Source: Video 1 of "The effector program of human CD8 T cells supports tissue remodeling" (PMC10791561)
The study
The authors use human cell cultures, including primary organoids, to test whether CD8 T cells affect tissue growth and remodeling as well as killing target cells.

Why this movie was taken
It is the "ECO only" control, without T cells, for a coculture experiment with activated human CD8 T cells. ECOs are extrahepatic cholangiocyte (bile duct) organoids grown from human gallbladder tissue and containing tissue stem cells. Per well, 20 organoids were dissociated and seeded in a 25 µl Matrigel dome in a 48-well plate, with growth-factor medium; the dome mixture was made without EGF. Single panel, bright-field, merged z-stacks from an Incucyte live-cell imager; no fluorescent marker, so grey levels report no specific molecule. The printed clock runs from 0d 0h to 5d 0h; the methods state a scan every 8 h. Played at 2 pictures per second, so file frames may repeat. Printed scale bar 1.70 mm; field 5.88 x 5.63 mm.

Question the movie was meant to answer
Without T cells, do dissociated organoids form new organoids over five days, and how do their number and size change?

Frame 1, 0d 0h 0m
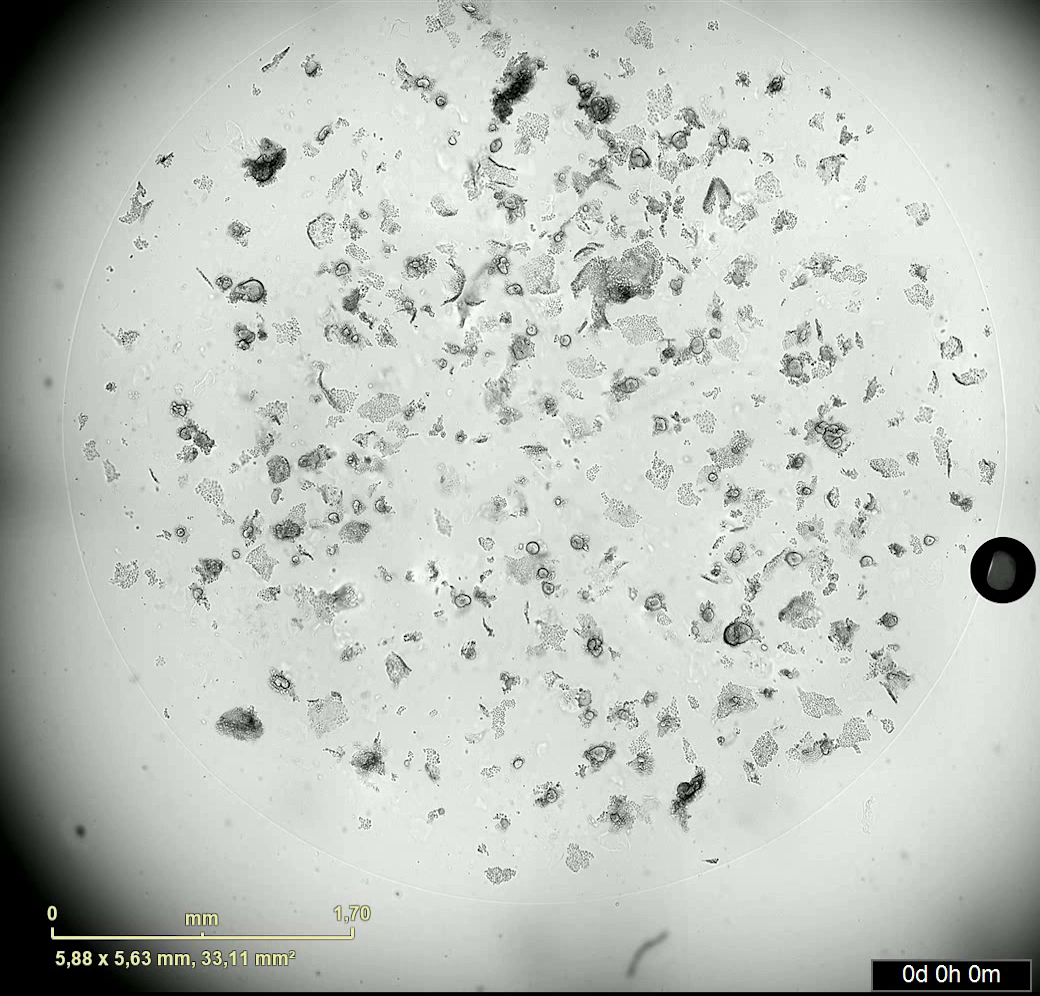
These are human gallbladder cholangiocytes, the epithelial cells that line the bile tract, held in a Matrigel dome. The gel supplies laminin-rich, basement-membrane-like matrix, and the medium supplies growth factors. In other cholangiocyte organoids, the cells polarize with their apical side inward and seal to one another with tight junctions. They then pump ions into the enclosed space, and water follows, so a hollow cyst inflates while stem or progenitor cells divide and enlarge its wall. Breaking organoids apart forces the epithelium to rebuild this architecture. The experiment asks how well it does so without T cells, setting the baseline against which any T-cell effect on growth, beyond killing, can be judged.

At time zero the epithelium is disrupted but not reduced to single cells. Twenty organoids have yielded a few hundred pieces across the dome, many of them flat, ragged sheets whose individual cells look rounded and granular, as torn monolayer would. A few dense clumps are probably folded or incompletely broken walls. Scattered among them are small, smooth-rimmed rings, mostly under about 150 µm, that already seem to enclose a lumen; these are probably surviving small cysts or fragments that resealed quickly. Bright-field cannot tell which cells are alive or which are stem cells, so the capacity to regrow remains to be shown.

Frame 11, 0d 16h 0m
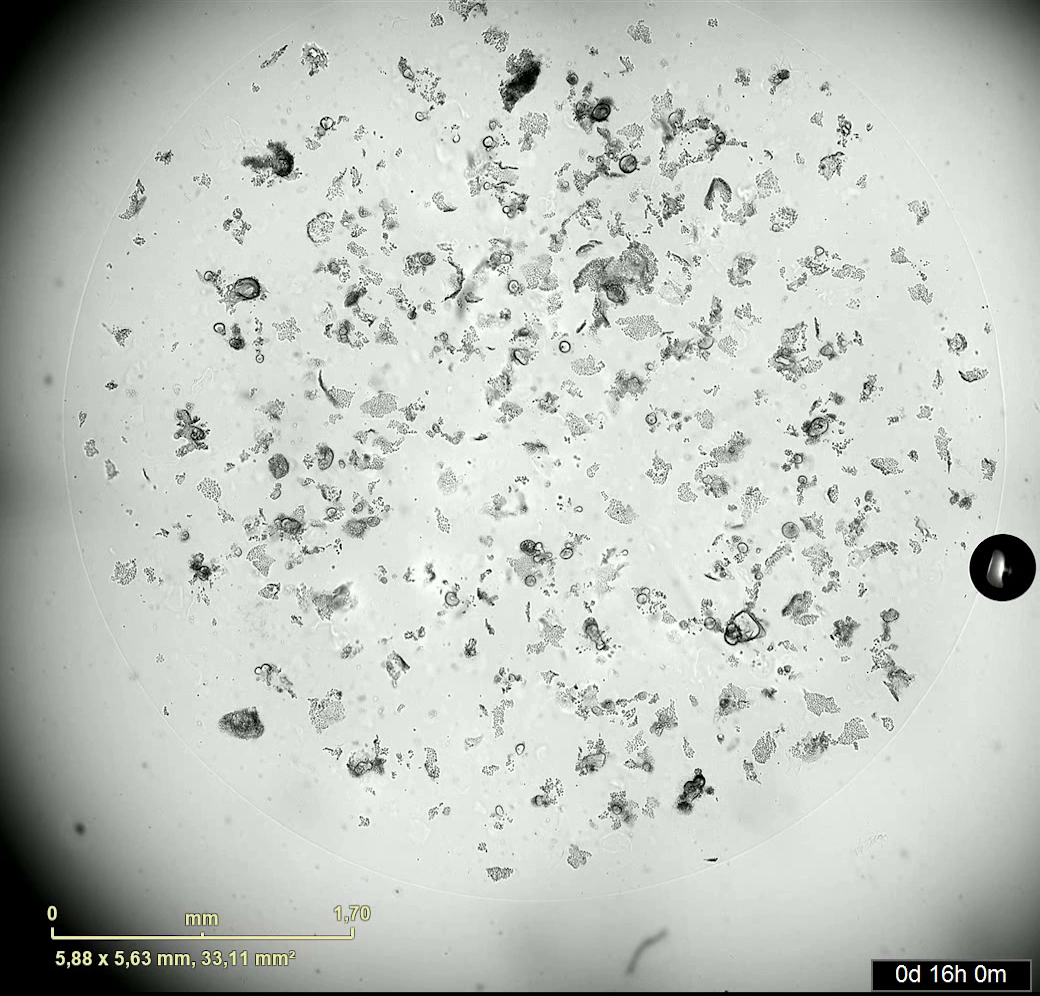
The surviving epithelium is splitting into two fates: some pieces reseal into cysts, while most torn sheets stay inert. By 8 h, several irregular fragments have rounded up into smooth, sharp-rimmed rings, mostly around 100 µm or less, and they persist at 16 h. Compact rounded bodies also emerge from a ragged clump and within the largest sheet. Cells probably contract their actomyosin, rejoin their free edges and restore junctions, so secreted fluid can be held in a lumen. Sixteen hours is short for much division, so early rounding probably owes more to reorganization and fluid than to new cells.

Most flat sheets keep their place and outline without closing, and their cells remain granular; many are probably dying or dead, though bright-field cannot prove it. Cysts are not all stable either. One small ring near the dome margin distorts by 8 h and by 16 h lies open as a thin, pointed flap, with loose cells nearby, so its epithelium lost the lumen but did not vanish. A larger cyst, about 170 µm wide at the start, looks folded and partly collapsed at 8 h, then reopens into a thin-walled, angular chamber about 200 µm wide, so an early loss of volume can already be reversed.

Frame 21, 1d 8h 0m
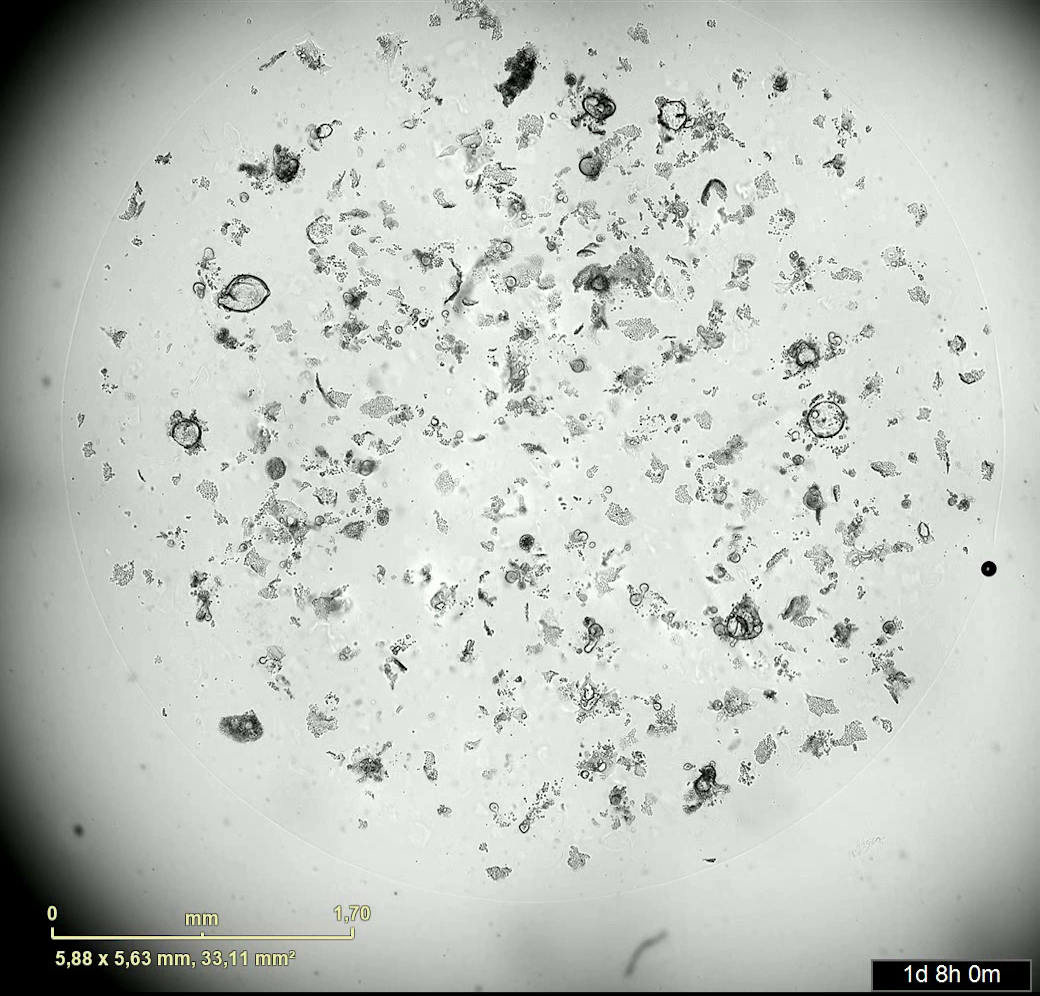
A minority of the resealed cholangiocyte pieces now inflate into true cysts, and filling outpaces what cell division could supply. The oval cyst on one flank of the dome widens from about 170 to nearly 280 µm by 24 h. On the opposite flank, a compact ring stays small until 24 h, then reaches about 210 µm by 32 h, several times its earlier volume, with loose cells left outside its wall. The likely driver is ion secretion into a sealed lumen, with water following and the epithelium stretching thin; cultured human gallbladder organoids do form cysts with the chloride channel CFTR along the lumen and swell when secretion is stimulated (PMC9171199). Proliferation probably contributes more slowly. Smaller cysts appear in other clumps.

Inflation is reversible. The angular cyst expands into a folded triangle at 24 h, then crumples by 32 h into a dense cluster that still holds at least one chamber. The flank cyst also becomes lens-shaped, suggesting partial deflation. Leaks or rupture under pressure are plausible, as in other cystic organoids (PMC7903752).

A second behaviour also begins: by 32 h one ragged clump lower on the dome has sent out a thin, smooth-edged, pointed sheet. Most original flat sheets still do not close, so cyst regrowth rests on few pieces.

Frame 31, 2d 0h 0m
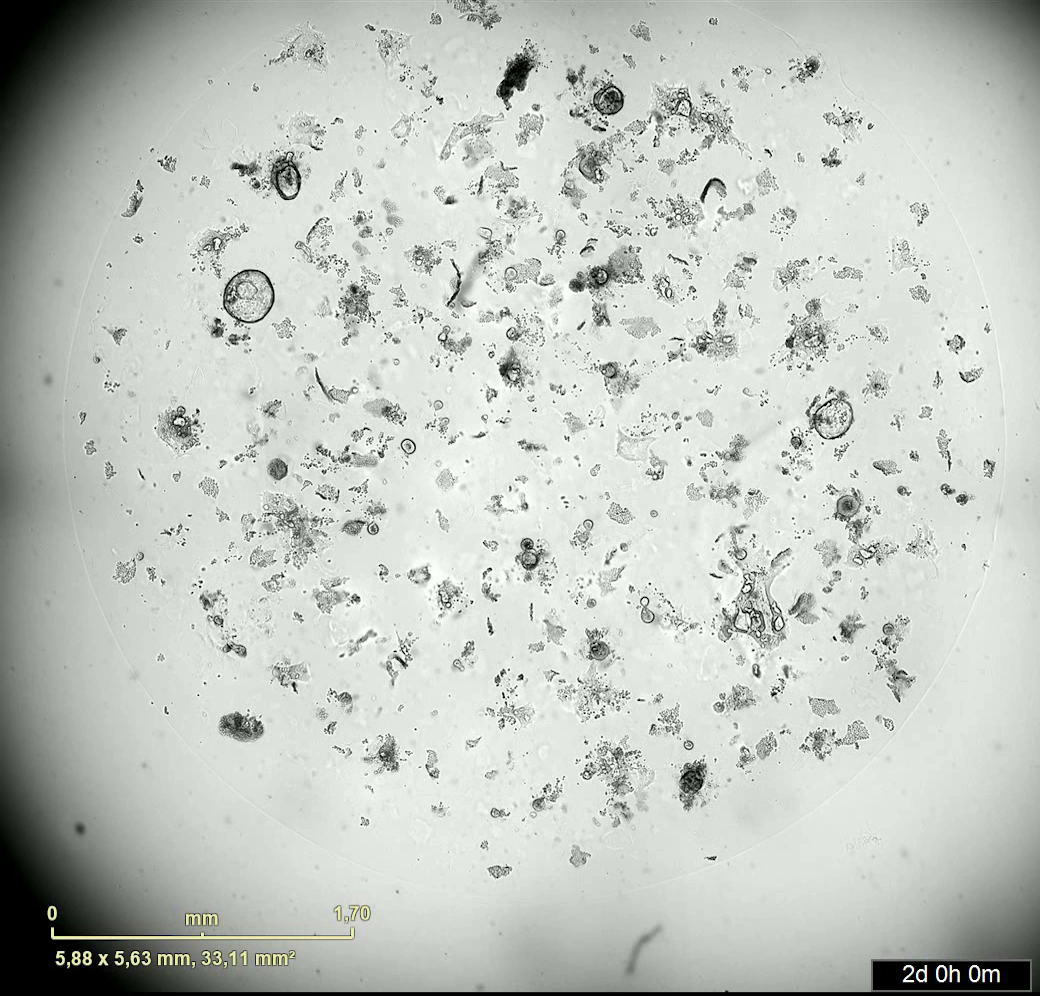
The cholangiocytes are in turnover: a few cysts gain fluid while others lose it, so organoid number and size do not simply climb. The largest flank cyst refills from its lens shape to a thin-walled sphere of about 370 µm by 40 h, then shrinks to roughly 290 µm with a thicker, darker wall by 48 h. Its stretched epithelium probably recoiled as fluid escaped through a leak; cholangiocarcinoma organoids likewise inflate, collapse and expand again (PMC7903752). Reabsorption is an alternative, because gallbladder epithelium can also absorb salt and water. The opposite cyst stays near 220 µm, with one side now indented.

Several smaller cysts collapse by 40 h into ragged cells. Above the largest cyst, a dense clump opens into an oval neighbour about 230 µm long, whereas a round cyst at the dome's upper margin reaches about 190 µm at 40 h and then contracts to about 165. Elsewhere, compact round bodies form.

More epithelium now spreads. The cyst that crumpled by 32 h persists as a folded, multi-lumened clump that extends to about 500 µm with drawn-out arms, so a failed cyst can become a different structure without dying. A faint, smooth-edged sheet widens nearby. These cells are probably migrating along matrix or plastic, though bright-field cannot show which. Most original flat sheets remain unclosed.

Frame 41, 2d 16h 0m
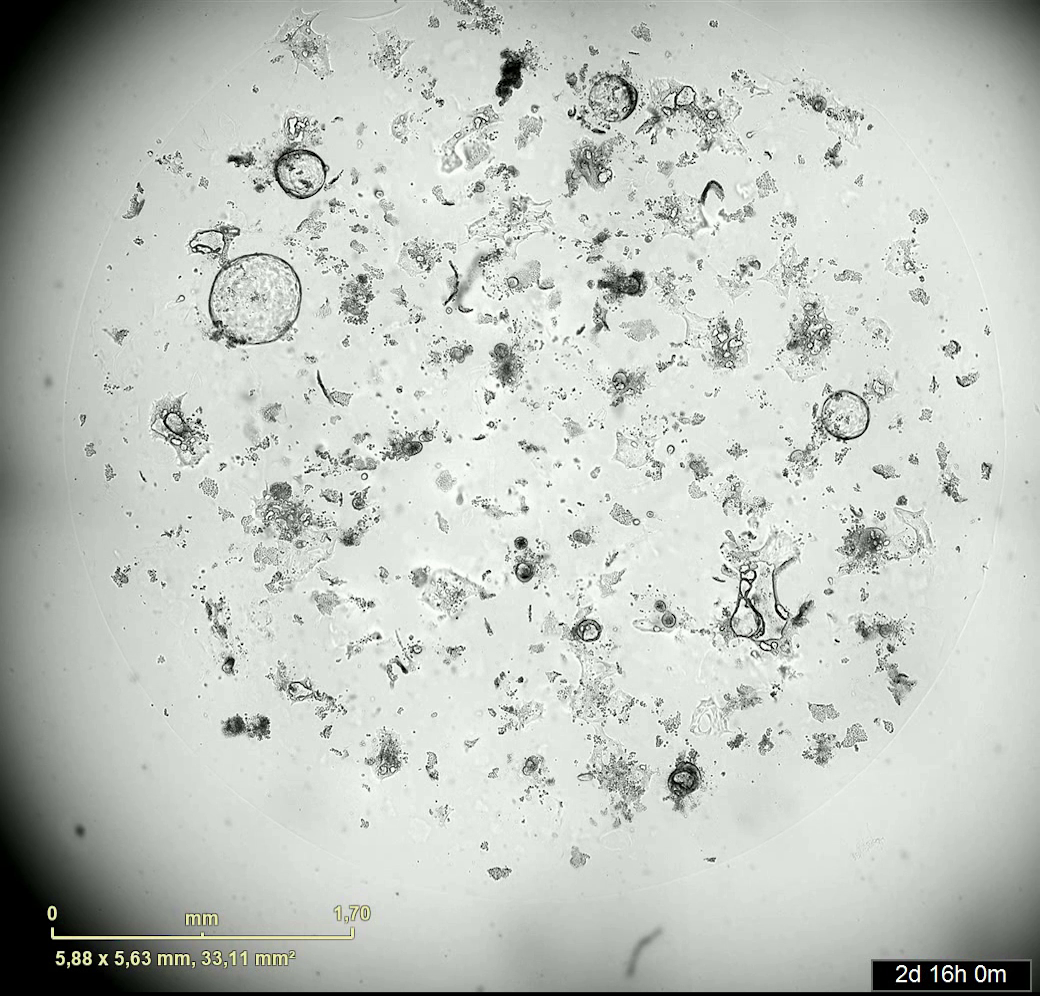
A few cholangiocyte cysts are now pulling far ahead, probably by secreting fluid into resealed lumens. The largest flank cyst swells from about 290 to 480 µm within 8 h, then only to about 520 µm. Its surface roughly triples, too fast for division alone, so its cells must mostly flatten. The crumpled fold seen within its outline disappears, and slack wall may have been drawn in, although the fold could have been a separate overlapping piece.

Other cysts follow their own schedules. The oval neighbour of the largest cyst rounds up to about 230 µm by 56 h and 290 µm by 64 h, with probable shed cells in its lumen. The upper-margin cyst first contracts further, to about 140 µm with a thick, dark wall at 56 h, then reaches about 270 µm by 64 h, a roughly sevenfold gain in volume that again points to fluid and not division. The opposite flank cyst loses its indentation and reaches about 270 µm. A small lower-margin cyst instead opens by 56 h and crumples by 64 h.

Spreading epithelium becomes more common: several clumps extend thin, pointed sheets, while the multi-lumened clump consolidates into smooth-walled chambers.

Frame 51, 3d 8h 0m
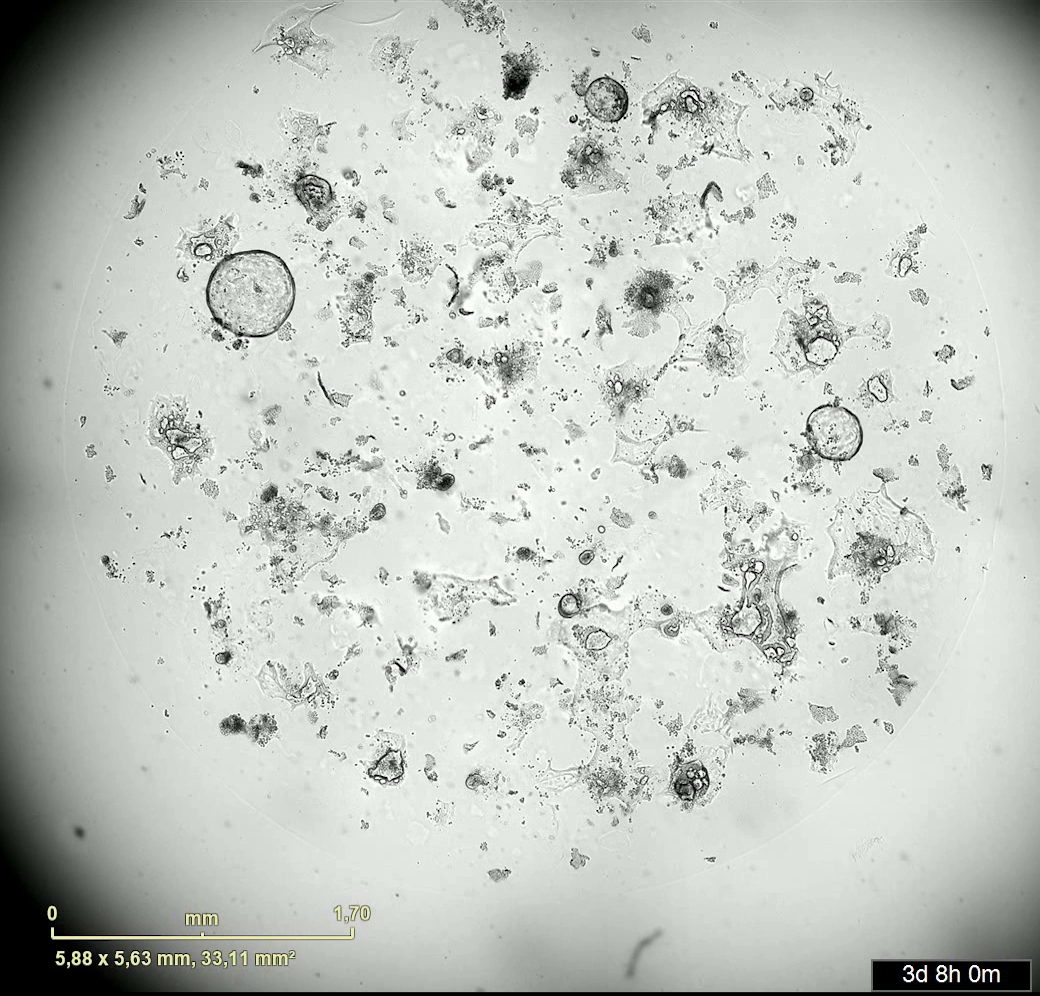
Cholangiocyte cysts keep alternating between gaining and losing fluid, while spreading epithelium claims more of the culture. The largest cyst shrinks from about 520 to 450 µm by 72 h, staying round, then recovers to roughly 500 µm by 80 h, so its wall probably recoiled without tearing apart. Its neighbour swells slightly to about 310 µm, then by 80 h crumples into a dense, folded body near 230 µm, consistent with a larger breach. The upper-margin cyst contracts to about 245 µm with a darker wall, whereas the opposite flank cyst reaches roughly 310 µm. Because they diverge in the same medium, each cyst's own balance of secretion, absorption and leakage probably matters more than a shared cue.

New lumens still open, including one near 200 µm within a granular clump above the opposite flank cyst. Below that cyst, a clump's thin, pointed sheet broadens to over 500 µm, and the multi-lumened clump gains continuous sheet around its chambers. By 80 h a strand of epithelium bridges the gap between this clump and the spreading sheet lower in the centre of the dome, so separate pieces are joining. Migration and flattening probably lead this spread, with division possibly contributing.

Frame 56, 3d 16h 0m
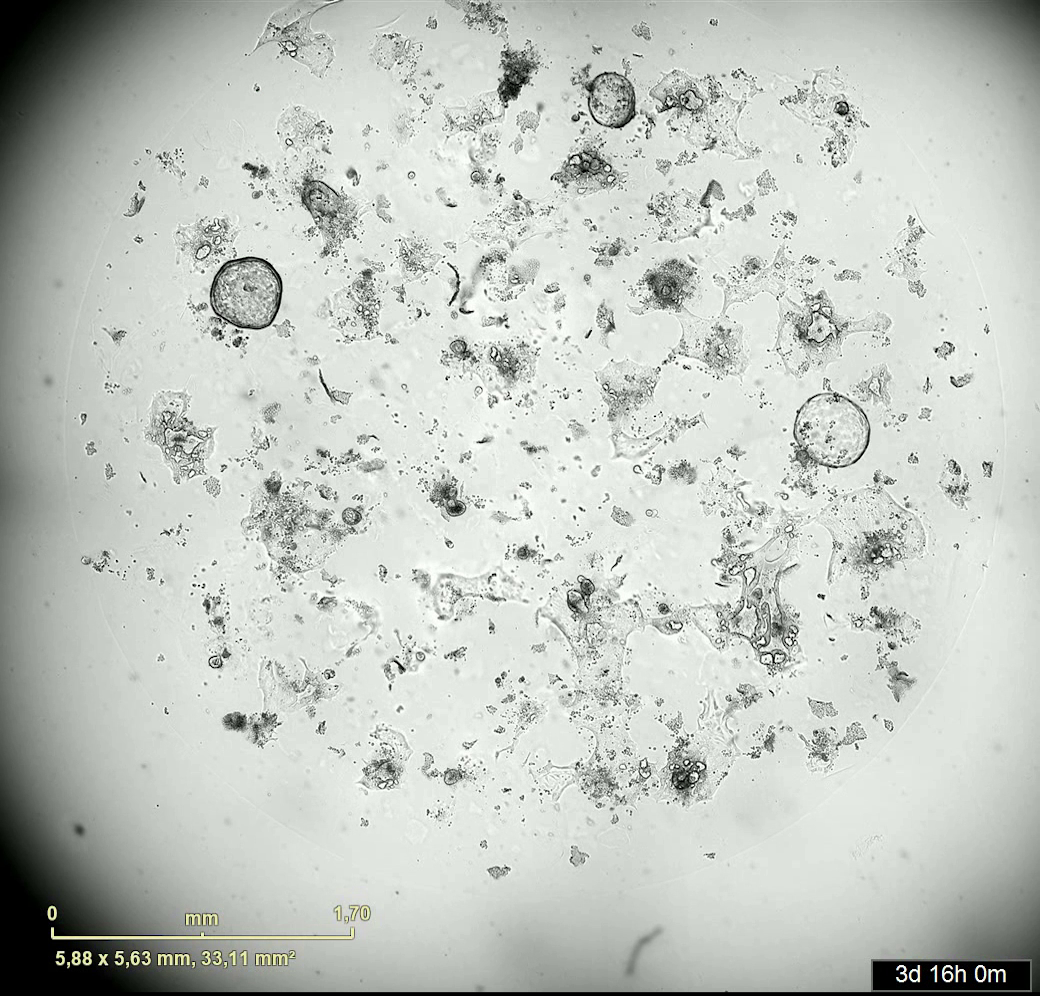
The cholangiocyte cysts again move in opposite directions, which supports each cyst's own fluid balance, not a medium-wide cue, as what sets its size. The largest cyst falls from about 500 to 405 µm, losing nearly half its volume, and its outline becomes slightly squared with a thicker, darker rim. Its stretched cells probably recoiled as fluid was lost, without complete rupture. The opposite flank cyst widens from about 310 to 415 µm, more than doubling its volume with a thin wall, as expected if secretion outpaces fluid loss. The upper-margin cyst refills into an oval about 320 µm long, with dark, probably shed cells inside.

Smaller cysts fare worse. Two in the lower centre crumple, and the roughly 200 µm lumen within the granular clump shrinks to an angular remnant amid spreading sheet. The previously crumpled neighbour elongates, with granular cells trailing from it, and shows no clear lumen; whether its wall is open or merely folded cannot be told. Yet a clump below the upper-margin cyst opens several small lumens, a central clump flattens into a broader sheet, and the strand linking the lower central sheet to the multi-lumened clump persists, so remodeling continues without T cells.

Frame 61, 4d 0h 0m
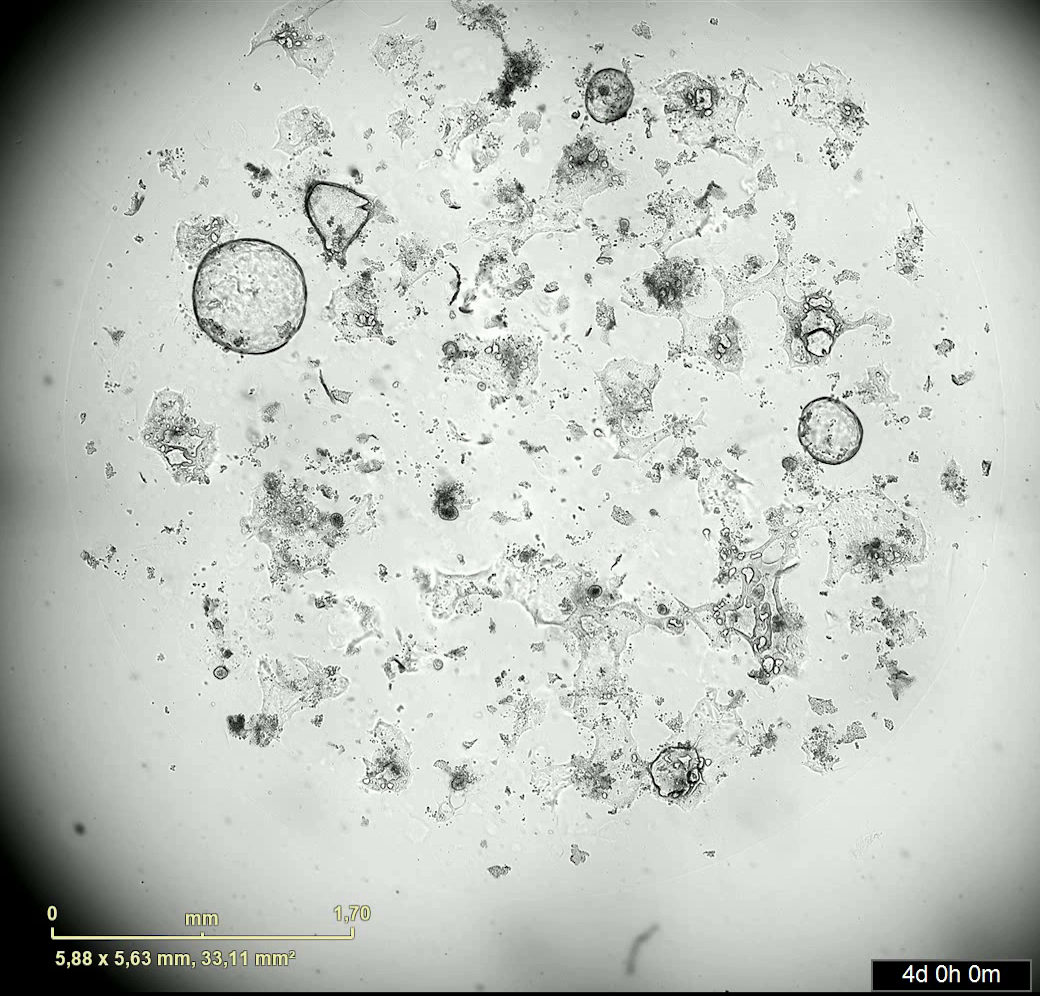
The largest cholangiocyte cyst refills, showing that its earlier shrinkage was reversible. In 8 h it grows from about 405 to 645 µm, its widest yet. Its volume roughly quadruples and its surface grows about 2.5-fold, so fluid secretion probably stretched an existing epithelium, with division adding little. In pancreas-derived organoids, cycles of filling and collapse were common below 400 µm and much rarer above (PMC7903752); this cyst still swings at larger sizes. The crumpled neighbour reopens as a notched, triangular chamber about 360 by 490 µm, so its wall can trap fluid again. The angular shape suggests tethered or folded wall, not even inflation.

Meanwhile the opposite flank cyst falls from about 415 to 360 µm, losing roughly a third of its volume. A lower-margin clump opens a ring near 300 µm, and the clump below the largest cyst enlarges its chambers, while the small lumens below the upper-margin cyst largely close amid spreading sheet. Lower in the dome, the epithelial strand between the lower central sheet and the multi-lumened clump becomes better defined, probably as migrating cells gather along it and put it under tension.

